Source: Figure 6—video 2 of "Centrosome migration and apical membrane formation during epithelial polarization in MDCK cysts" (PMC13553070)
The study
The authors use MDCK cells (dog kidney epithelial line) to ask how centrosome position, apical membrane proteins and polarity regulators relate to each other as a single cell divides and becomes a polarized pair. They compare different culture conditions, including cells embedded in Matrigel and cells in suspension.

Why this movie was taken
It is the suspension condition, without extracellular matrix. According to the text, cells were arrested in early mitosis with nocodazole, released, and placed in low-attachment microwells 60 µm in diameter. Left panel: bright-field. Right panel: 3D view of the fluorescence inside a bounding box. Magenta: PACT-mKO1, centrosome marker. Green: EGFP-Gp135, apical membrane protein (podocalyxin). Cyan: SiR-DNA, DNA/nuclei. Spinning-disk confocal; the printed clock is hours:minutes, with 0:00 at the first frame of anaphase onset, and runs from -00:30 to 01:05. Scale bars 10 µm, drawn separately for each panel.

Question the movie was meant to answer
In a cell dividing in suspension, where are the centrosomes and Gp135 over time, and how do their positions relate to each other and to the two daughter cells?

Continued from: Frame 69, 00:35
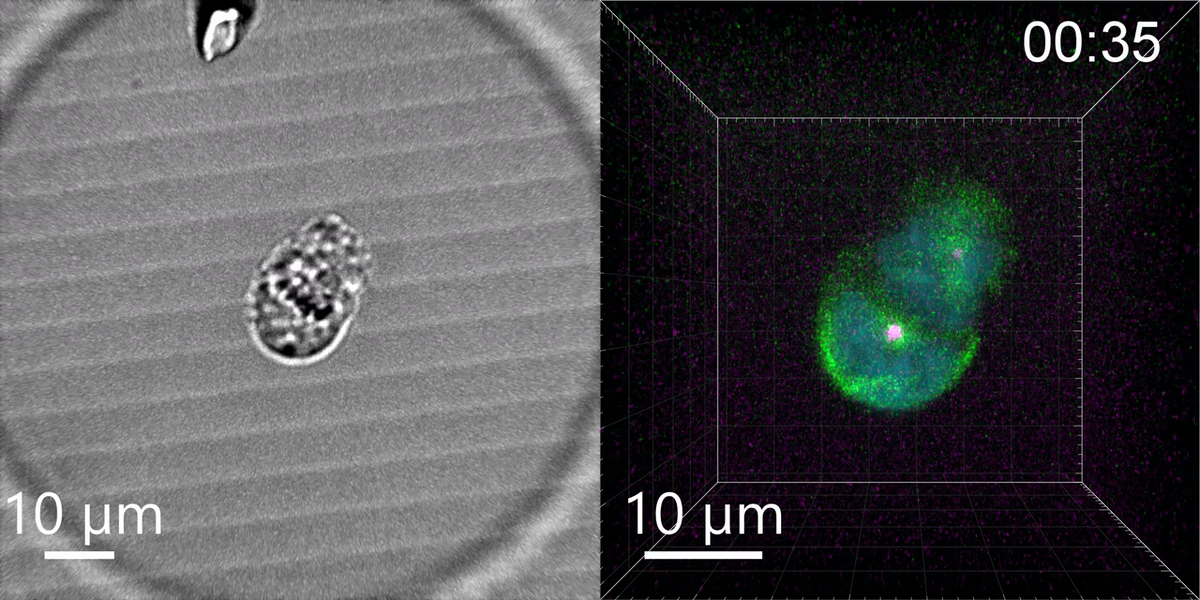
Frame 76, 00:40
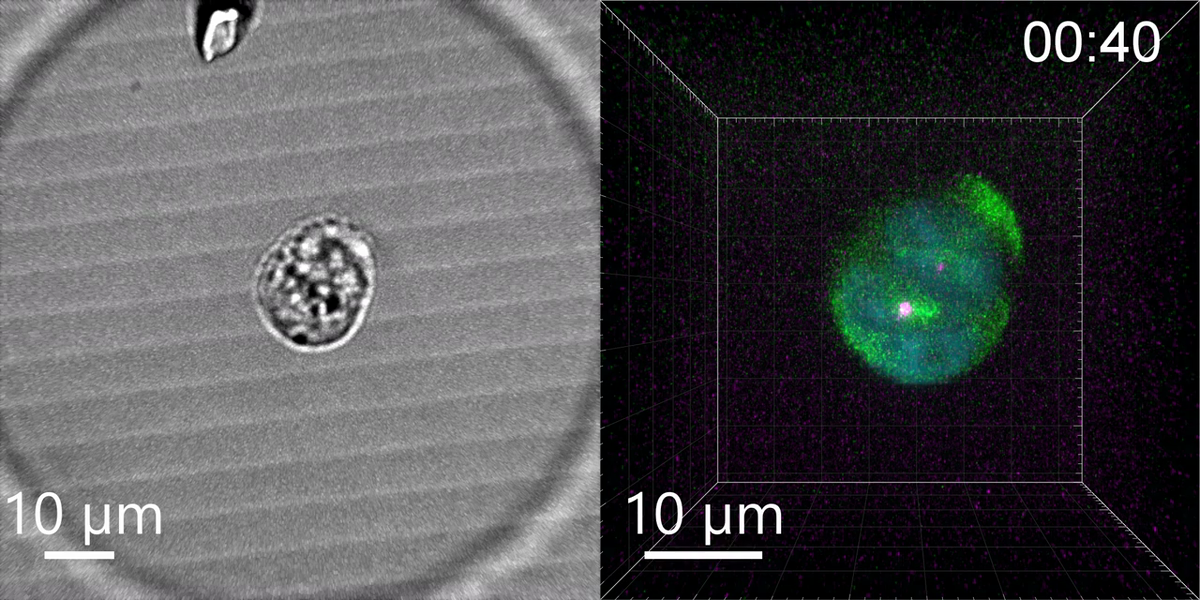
The sisters have compacted into an almost round pair, and both now carry Gp135 on their free surfaces. The second daughter's diffuse outer Gp135 has given way to a bright cap on its outer cortex, away from the contact. Vesicle fusion or clustering of surface protein could build such a cap, but rotation may also have brought an existing patch into profile. The first daughter's band is fainter and more patchy, perhaps spreading over the surface or tilting face-on. The contact edge shows no comparable Gp135 line, strengthening the case for outward-facing apical polarity.

The centrosomes have drawn from about 8.5 to 5 µm apart in projection. The dimmer one now lies closer to the contact, opposite its daughter's cap, so both daughters appear to have inward centrosomes and outward surface Gp135. Pair tilt could account for some of the approach, since the two nuclei now overlap in view.

The Gp135 focus beside the brighter centrosome has begun to fade and has stretched to one side, and the other daughter's central Gp135 is only a weak band. Both pericentriolar pools are therefore shrinking as the cap appears, although no traffic between a pool and the surface is visible.

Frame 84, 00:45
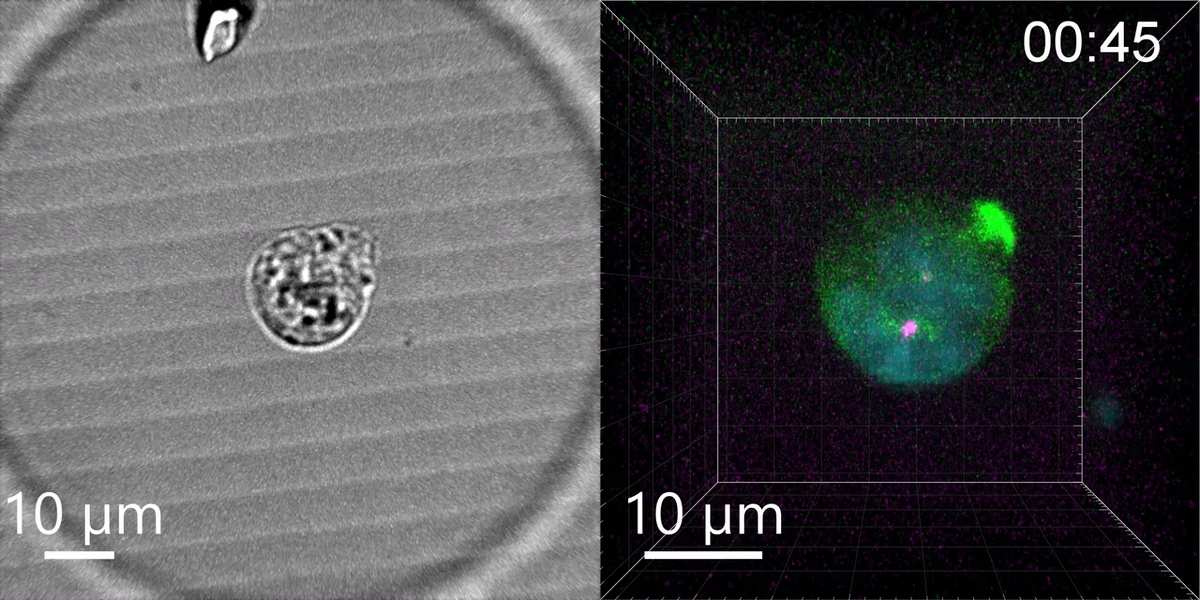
Surface Gp135 is concentrating into one compact domain on the outer cortex, while the centrosomes stay near the middle of the pair. The second daughter's cap has shortened from about 8.5 to 5.5 µm and become much brighter. The Gp135 within 3 µm of its peak has risen by about half while the pair's total barely changed, so protein has been gathered here rather than newly made. It coincides with a small angular bulge in bright-field, so the membrane there probably projects or folds outward. Actin-linked Gp135 could be clustering, perhaps with dense microvilli or added vesicles, although turning the patch edge-on would also brighten it.

The first daughter's outer band has weakened further, so the outward Gp135 domain is now strongly lopsided between the sisters. The compact Gp135 focus beside its centrosome has faded into a weak, stretched band between the nuclei, continuing its decline. That pool cannot simply be assigned as the cap's source, because it appears to lie in the other daughter.

The centrosomes remain about 4.5–5 µm apart, though their axis turned roughly 20°. Their approach has paused in projection, with both still well away from the cap.

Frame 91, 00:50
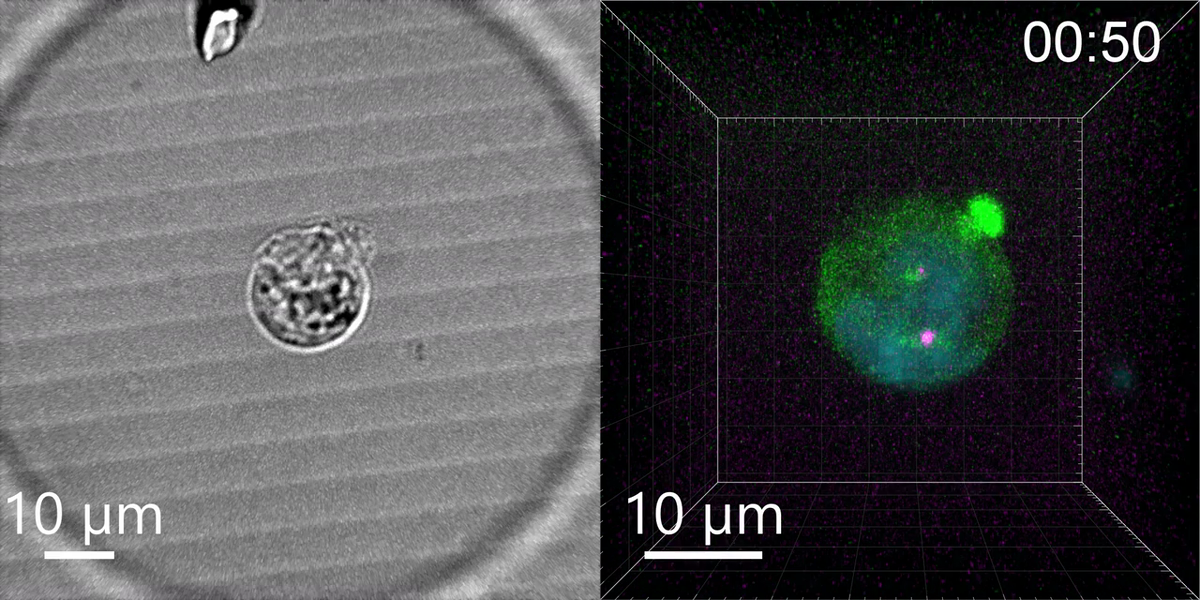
The pair keeps gathering its strongest Gp135 into a small outer protrusion instead of spreading it over the free surface. The cap has shortened from about 5.5 µm to a rounded patch about 4 µm across that stands out from the nearly spherical pair. In bright-field, the angular bulge beneath it has become a ragged, granular projection. Elsewhere, podocalyxin recruits ezrin and actin and promotes microvilli (PMC1796660), so this could be a tuft of folded, Gp135-rich membrane; a bleb or membrane about to be shed is also possible. The cap is therefore not clearly a mature apical domain. Weaker Gp135 remains diffuse around other free surfaces.

The centrosomes are about 5.5 µm apart against 4.5–5 µm before, while their axis turns roughly 20°; this is probably mostly rotation. The dimmer one lies within about 2 µm of the pair's centre and some 7 µm from the cap, so it has not followed Gp135. The brighter one has drifted to about 4 µm from the centre, on the side away from the cap. The nuclei overlap in view, so where each centrosome lies relative to the hidden contact is uncertain. A faint Gp135 focus now lies beside the dimmer centrosome, possibly a small recycling pool in this daughter too.

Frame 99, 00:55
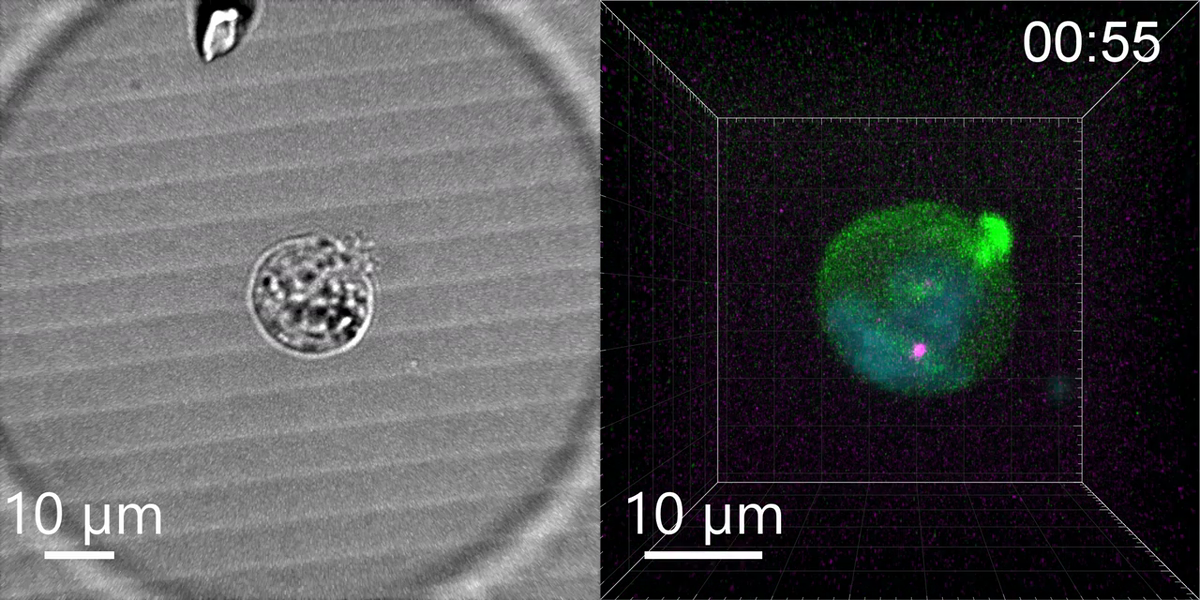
The pair keeps its layout: surface Gp135 stays outside, most strongly at the outer protrusion, and neither centrosome lies beneath it. The cap and the centrosome axis have turned about 10–15° in the same sense, so the unanchored pair has probably rolled as a unit. The centrosomes are still about 5.5 µm apart. The dimmer one remains near the middle of the pair, roughly 7 µm from the cap, and the brighter one lies about 4.5 µm from the middle, on the side away from the cap.

The cap has lengthened slightly toward the cell, and its base now merges with the cortex. This favours attached, folded membrane over a fragment already shed, although bright-field granules at its edge leave shedding possible. Elsewhere, Gp135 forms a clearer rim along the free cortex of the cap-bearing daughter. Some protein may be spreading or being delivered there, but the roll could have brought this membrane into profile. Gp135 beside its centrosome has loosened from a compact focus into a diffuse cloud, consistent with a changeable recycling pool. A faint Gp135 band lies between the nuclei beside the brighter centrosome; it is much weaker than the cap and is probably what is left of that daughter's pool, so nothing here yet looks like a lumen.

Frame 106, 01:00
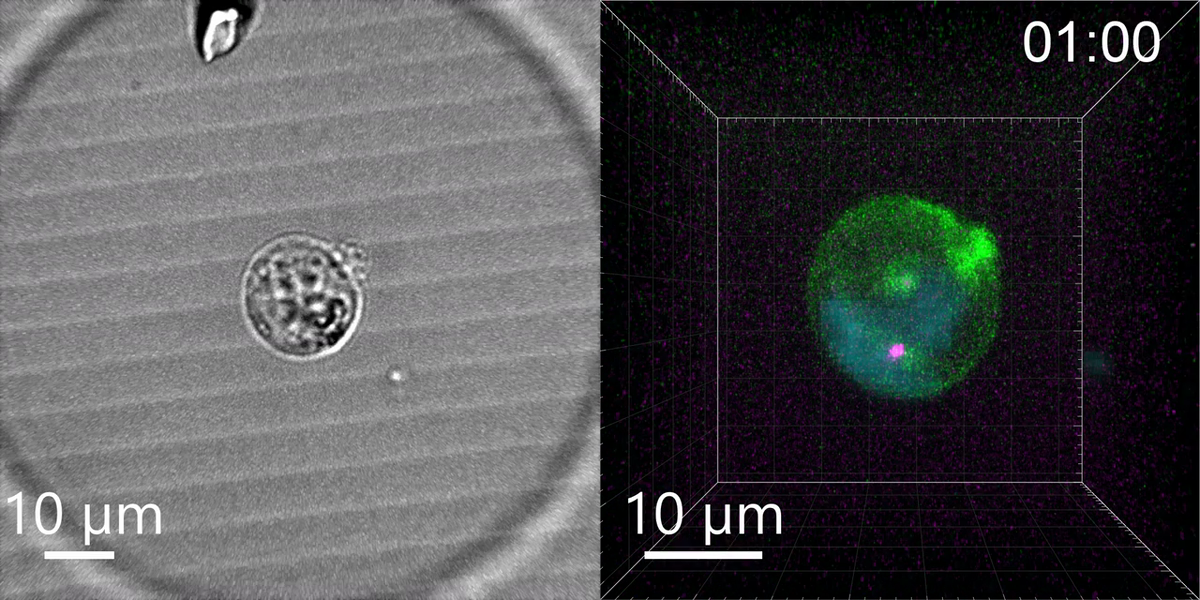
The cap-bearing daughter seems to be drawing its Gp135-rich protrusion back into its surface. The cap's brightest point has moved from about 8.5 to 7.5 µm from the middle of the pair, and it has become dimmer and more patchy, with a broader base. The Gp135 within 3 µm of it has hardly changed, and a stronger Gp135 rim now lines the neighbouring free cortex on one side, which fits lateral spreading or retraction of folded membrane more than loss. A tilt in depth could also dim and shorten the cap, and the granular projection persists in bright-field, so some shedding remains possible.

Gp135 around that daughter's dimmer centrosome has regathered from a diffuse cloud into a compact focus about 2.5 µm across, at the edge of the nucleus. This strengthens the case for a pericentriolar recycling pool. Endocytosis from the cap might feed it, but no vesicle traffic between them is visible.

The centrosomes are about 6 µm apart, with their axis almost unchanged. The dimmer one is close to the pair's middle, but at the margin of its nucleus rather than on the side facing its sister's nucleus. The brighter one lies nearly 5 µm from the middle, beside the boundary between the nuclei. The surface Gp135 maximum therefore still has no centrosome beneath it, and no bright, lumen-like line lies between the sisters.

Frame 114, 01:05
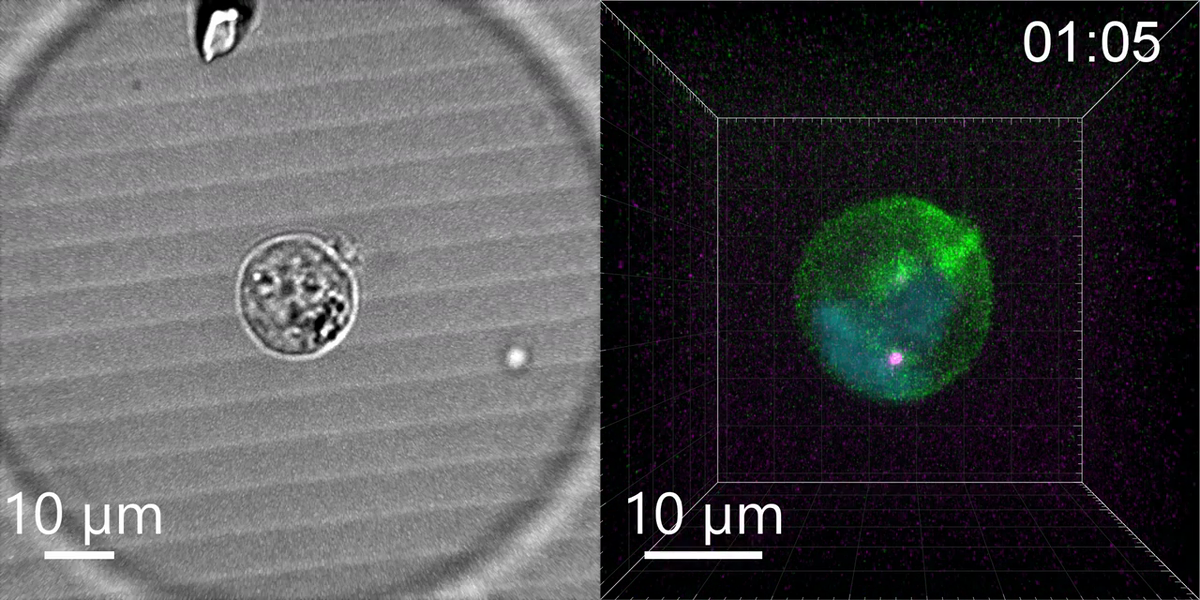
The cap-bearing daughter continues to fold its Gp135-rich protrusion back into its surface, making the pair rounder. The cap has dimmed by about a fifth and broken into patches flush with the cortex, its brightest point moving from about 7.5 to 6 µm from the middle of the pair. The Gp135 within 3 µm of that point is unchanged and the neighbouring free membrane stays labelled, which favours flattening and lateral spreading over wholesale shedding, although tilt could contribute and a small granular remnant remains in bright-field.

Around the dimmer centrosome, the compact Gp135 focus has loosened into an elongated cloud, as expected of a changeable recycling pool. The centrosomes have moved from about 6 to 7 µm apart, and the dimmer one now lies about 5 µm from the cap rather than 7, mainly because the cap receded.

By 65 minutes after anaphase onset, surface Gp135 lies mainly outward and neither centrosome sits directly under its maximum. The dimmer centrosome is near the pair's middle, at the margin of its nucleus, and the brighter one about 5 µm from the middle, about 10 µm from the cap. Without matrix, this pair has not aligned the two, and no bright, lumen-like Gp135 line is visible between the sisters.

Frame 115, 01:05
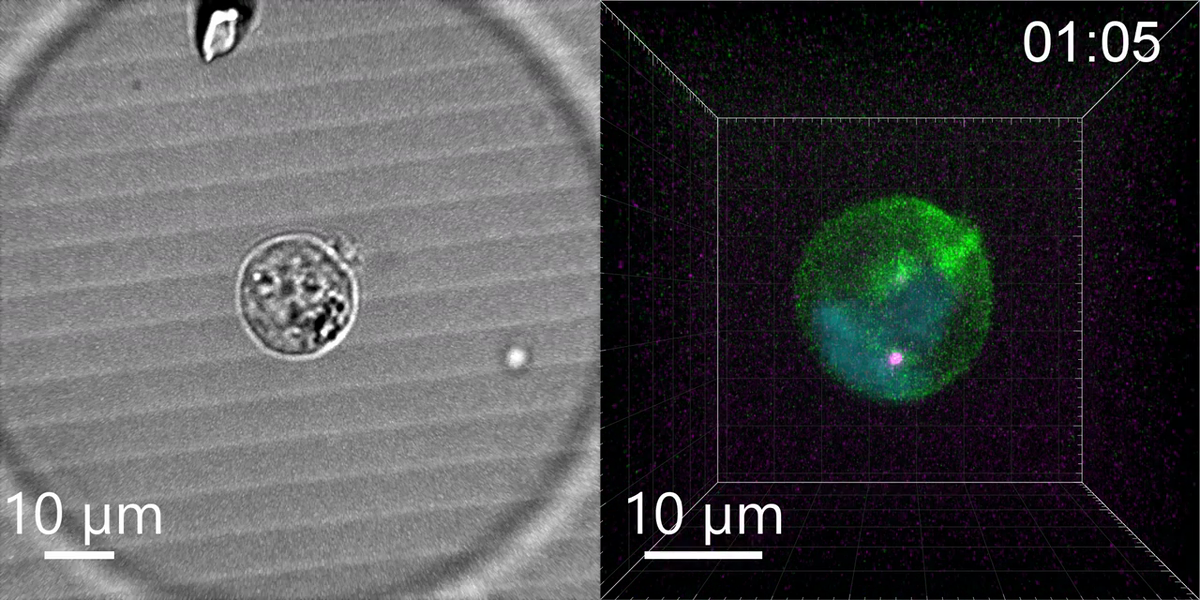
The sister pair shows no further change: this is the same 01:05 time point, so it gives no new evidence about centrosome movement or Gp135 traffic. Nothing here shows whether the fading outer cap would go on flattening.

The layout remains as described. Gp135 is strongest on the free outer cortex, and a weaker cloud surrounds the dimmer PACT-labelled centrosome near the pair's middle; the brighter centrosome lies about 5 µm from the middle, at the boundary between the nuclei and far from the cap. Centrosome position and the main surface Gp135 domain can therefore stay separate for at least this early period after division.

One pair followed for 65 minutes cannot show that missing matrix causes this arrangement, which needs the Matrigel comparison, or that it is permanent. The cloud is probably a pericentriolar recycling pool, but without a membrane marker in this projection, a small Gp135 patch at the sister contact cannot be excluded.

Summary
A lone MDCK cell divides, then its daughters adhere and re-sort surface Gp135 without matrix. From -00:30 to -00:15 chromosomes congress between two centrosomes, while Gp135 covers the periphery unevenly. By 00:00 chromosomes have separated, with centrosomes at the outer poles. From 00:05 to 00:10 the furrow closes and Gp135 concentrates there, probably as compacted membrane plus delivered vesicles. From 00:15 to 00:30 nuclei re-form, Gp135 shifts from the contact to one daughter's free cortex, and that daughter's centrosome turns inward. Its nuclear hollow and granules keep facing the contact, so migration explains this better than rotation of the daughter. From 00:35 to 00:40 the second centrosome also approaches the middle in projection, as the pair compacts and tilts. From 00:40 to 00:50 outer Gp135 gathers into a protruding cap, which flattens by 01:05 without measurable loss of local Gp135. A weaker Gp135 pool appears round both centrosomes from 00:10. The brighter one's peaks at 00:30–00:35 and then fades; the dimmer one's is nearly lost at 00:40 and regathers by 01:00. These are probably recycling endosomes. No bright, lumen-like Gp135 line appears, and the contact plane becomes hard to see after 00:40.

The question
Partly answered. Centrosomes begin at the spindle poles, outside the chromosomes, while Gp135 becomes strongest at the furrow (00:00–00:10). The arrangement then reverses: by 00:30 one centrosome faces its sister while Gp135 lines that daughter's opposite, free cortex. This is the clearest frame. The second daughter appears to follow by 00:40. The centrosomes come closest at 00:40–00:45 (about 4.5 µm in projection), then drift to 7 µm apart by 01:05. From 00:50 to 01:05 the main Gp135 domain is still outward and away from both centrosomes, apart from the weaker pool near them. Late positions relative to each daughter are less certain: the nuclei overlap, the dimmer centrosome ends at the margin of its nucleus, and the brighter one lies about 5 µm off the pair's centre. In the study's Matrigel movie, by contrast, Gp135 gathers as a bright line between the sister nuclei by 00:50–01:05, with one centrosome on it and the other close by. One pair per condition cannot establish that missing matrix is the cause, although blocking β1-integrin also impairs removal of apical protein from the outer surface of MDCK doublets (PMC11609601).

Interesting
1. The pair becomes one sphere about 17 µm wide, close to the mother's size (00:50–01:05). Strong compaction, one daughter overlying the other, or furrow regression could explain this; my earlier notes assumed compaction. Confidence in the shape is high, in its cause low. A membrane marker, E-cadherin and midbody labelling, or photobleaching one daughter's cytoplasm, would distinguish them.

2. Gp135 lines mainly one daughter at 00:30, the one with the brighter centrosome, then a cap appears apparently on the other. Furrow membrane may be inherited unequally. Confidence is moderate early, low later because of rotation. Many pairs, scored in 3D with a mother-centriole marker and a neutral membrane dye, would test for a consistent bias.

3. The Gp135 cap bulges outward, then flattens (00:45–01:05) while the Gp135 within 3 µm of it stays constant, which argues against wholesale shedding. It could be a microvillus-rich tuft or a bleb. Confidence in the protrusion is fairly high, in its nature low. Ezrin and actin imaging, correlative electron microscopy and ezrin inhibition would help.

